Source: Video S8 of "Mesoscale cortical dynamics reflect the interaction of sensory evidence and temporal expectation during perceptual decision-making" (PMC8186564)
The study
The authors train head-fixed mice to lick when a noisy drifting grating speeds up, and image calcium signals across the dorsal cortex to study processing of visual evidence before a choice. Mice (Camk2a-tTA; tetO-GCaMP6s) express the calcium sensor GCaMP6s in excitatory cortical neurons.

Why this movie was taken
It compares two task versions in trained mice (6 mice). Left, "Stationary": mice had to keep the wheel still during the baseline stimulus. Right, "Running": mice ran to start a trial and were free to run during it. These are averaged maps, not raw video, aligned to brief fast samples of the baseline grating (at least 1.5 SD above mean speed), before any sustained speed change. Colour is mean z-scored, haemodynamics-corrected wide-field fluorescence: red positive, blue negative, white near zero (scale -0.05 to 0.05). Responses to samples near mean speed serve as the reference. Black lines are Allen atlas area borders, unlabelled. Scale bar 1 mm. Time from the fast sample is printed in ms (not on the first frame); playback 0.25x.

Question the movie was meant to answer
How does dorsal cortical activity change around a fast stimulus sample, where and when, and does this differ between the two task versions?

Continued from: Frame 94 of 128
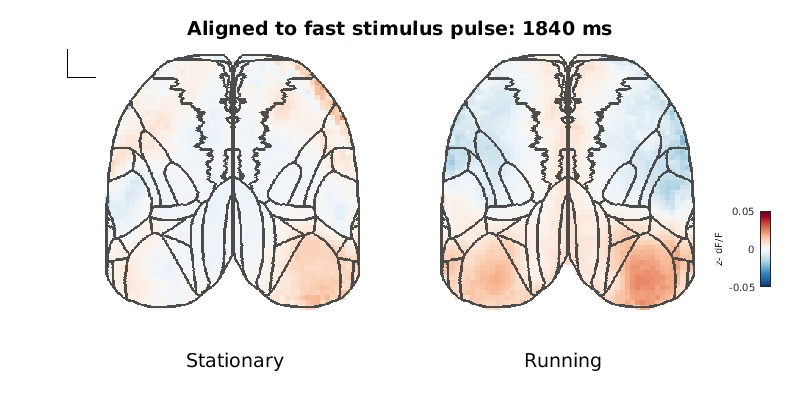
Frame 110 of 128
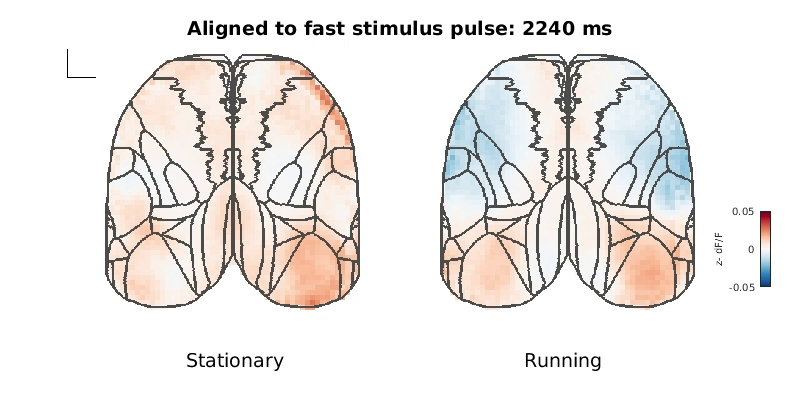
In running mice, late V1 activity is slowly subsiding: its central focus weakens in both hemispheres from 1840 to 2240 ms, though V1 stays above reference. A gradual decline over hundreds of milliseconds suggests a slow change in visual gain, adaptation or behavioural state, rather than a new response to one sample. Lateral motor and somatosensory cortex stay below reference, while medial M2's trace nearly vanishes by 2040 ms and only faintly returns, so no lasting frontal signal holds the sample.

In stationary mice, most of the cortex rises above reference by 2240 ms, after frontal cortex has risen, dipped and risen again. V1 is now positive on both sides, though only faintly in one hemisphere, while in the other it roughly matches running mice. My last note therefore overstated V1 as the late difference between tasks, which weakens locomotor gain as the main cause. The same hemisphere has the stronger V1 in both tasks, yet the early dip was nearly equal on the two sides, so unequal visual drive or signal quality does not explain it easily. These shared swings probably reflect background state.

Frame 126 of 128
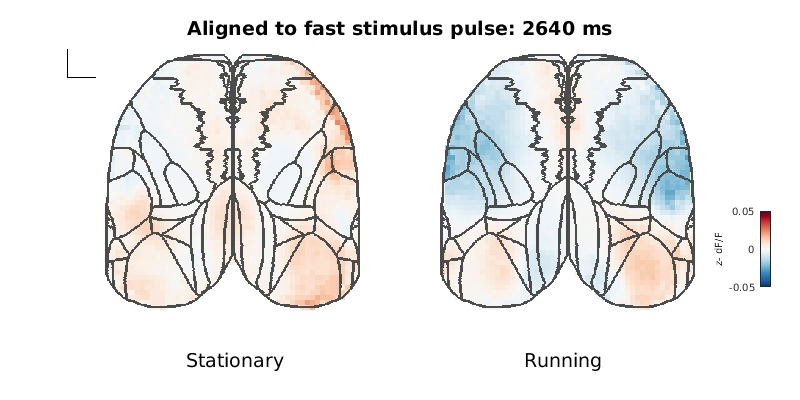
The sample's effect is over in both tasks, and the cortex now shows slow background activity with no frontal signal growing toward a choice. In running mice, lateral motor and somatosensory cortex sink further below reference by 2480 ms, partly recover by 2560 ms, then deepen again by 2640 ms on both sides. V1 moves with them: it weakens steadily to 2480 ms, recovers partly by 2560 ms and slips again, on top of its slow decline. Such joint waxing and waning fits fluctuating movement or arousal, or averaging noise, better than a steady after-effect. Medial M2's faint trace strengthens at 2520 ms and slips back, so it does not look like stored evidence.

In stationary mice, the broad rise at 2240 ms largely collapses within 80 ms, confirming it as a transient swing. Frontal activity then returns weakly and unevenly, mainly in one hemisphere. V1 stays more positive on that same side, as in running mice. Because the early V1 dip was nearly symmetric, this late bias is probably one-sided background activity rather than unequal visual drive or a task effect.

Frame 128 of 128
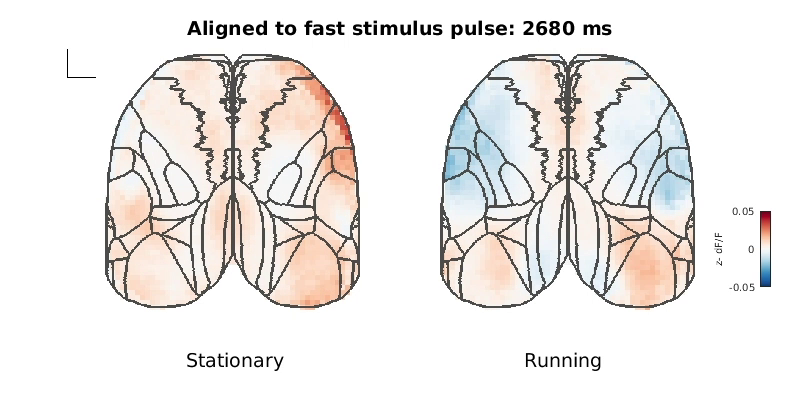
Both cortices end the movie on another broad background swing, with no sign of a renewed response to the sample. In one 40 ms step nearly all areas shift slightly upward: in running mice the lateral motor and somatosensory deficit becomes shallower, more so in one hemisphere, while medial M2 and V1 firm slightly; in stationary mice weak frontal positivity now covers both hemispheres, so its one-sidedness in my last note was temporary. A shift this widespread and fast probably reflects shared arousal or movement fluctuations, or averaging noise. The strongest stationary signal hugs the anterolateral edge of one hemisphere, where poor signal quality could exaggerate it.

Overall, a fast sample produces a focal V1 dip in both tasks, then M2 activity that outlasts the dip's peak. Running mice add a much larger, widespread activation, probably tied partly to movement, whereas stationary mice show a weaker, mainly frontal response. Neither map demonstrates evidence stored until a choice.

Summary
Excitatory cortical neurons report spiking and synaptic drive through GCaMP6s. Grating motion probably reaches V1 through retina and thalamus, then frontal areas that prepare or adjust movement. Before the fast sample, both tasks show only weak, drifting activity. V1 then dips focally in both hemispheres, visible from 80 ms, meaning less calcium than after mean-speed samples. In stationary mice the dip is about twice as deep and lowest at 200-280 ms; in running mice it is lowest at 160 ms and shrinks from then on.

In running mice, activity spreads across motor and somatosensory cortex from 160-240 ms. Anteromedial M2 dominates, saturating the scale, with its largest saturated area at about 400 ms. The activation fluctuates near a plateau until about 500 ms, then declines largely together, drops most abruptly by 1040 ms and leaves a faint M2 trace by about 1240 ms. V1 recovers by 640-680 ms and then stays positive.

In stationary mice, mainly anterior M2 rises weakly from about 240 ms, reaches roughly 0.02, outlasts V1's recovery (about 1040 ms) and fades by about 1600 ms. Later changes, to 2680 ms, resemble background swings.

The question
The movie answers partly. It clearly shows where and when average activity changes: V1 falls first in both tasks (frame 27), and frontal cortex rises afterwards, while the dip levels off or already fades (frames 30-33). The tasks differ strongly. Stationary mice have a deeper, longer V1 dip and a small, mainly frontal rise; running mice have a shallower dip and widespread activation centred on M2 (frames 33 and 48), which largely fades by frames 62-78.

It does not show why they differ. Without movement records, variability across the six mice or statistics, visual evidence cannot be separated from running, whisking or arousal. In another visual task, early visual and frontal signals did not depend on acting, whereas later widespread activity appeared only before movement (PMC8324299). Companion maps help for the stationary task: slow samples do not raise M2, and naive mice lack its lasting response to speed, so that rise probably depends on learned evidence. Saturation hides M2's true peak, and slow GCaMP6s blurs durations.

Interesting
1. V1 falls while M2 rises. Companion maps show that slow samples raise the same V1 site by about as much, yet lower M2 only slightly. V1 thus follows speed in both directions with inverted sign, while M2 favours fast samples. Many V1 neurons may prefer slower motion; in other work V1 preferred slower speeds than higher visual areas (PMC12796763). The signs are clear; the mechanism is uncertain. Two-photon imaging of speed-tuned excitatory cells and interneurons during slow and fast samples would test it.

2. Lateral somatosensory cortex, probably including barrel field, lies below reference in stationary mice but above it in running mice at 320 ms, more strongly in one hemisphere. Fast samples may trigger body or whisker movement in one task and suppress it in the other. The stationary fall began before the sample, so only its later deepening could be a response. I am moderately sure of the sign difference and unsure of the cause. Video tracking with movement regressed out, or whisker trimming, would test it.

3. V1 in running mice turns positive after its dip and later centres near the same site. Rebound, locomotor gain or later grating fluctuations could explain this. Confidence is low: stationary V1 also rises after fast samples, though less evenly, while V1 after slow samples returns to about reference. Single fast pulses on a constant-speed grating, sorted by running speed, would separate these.

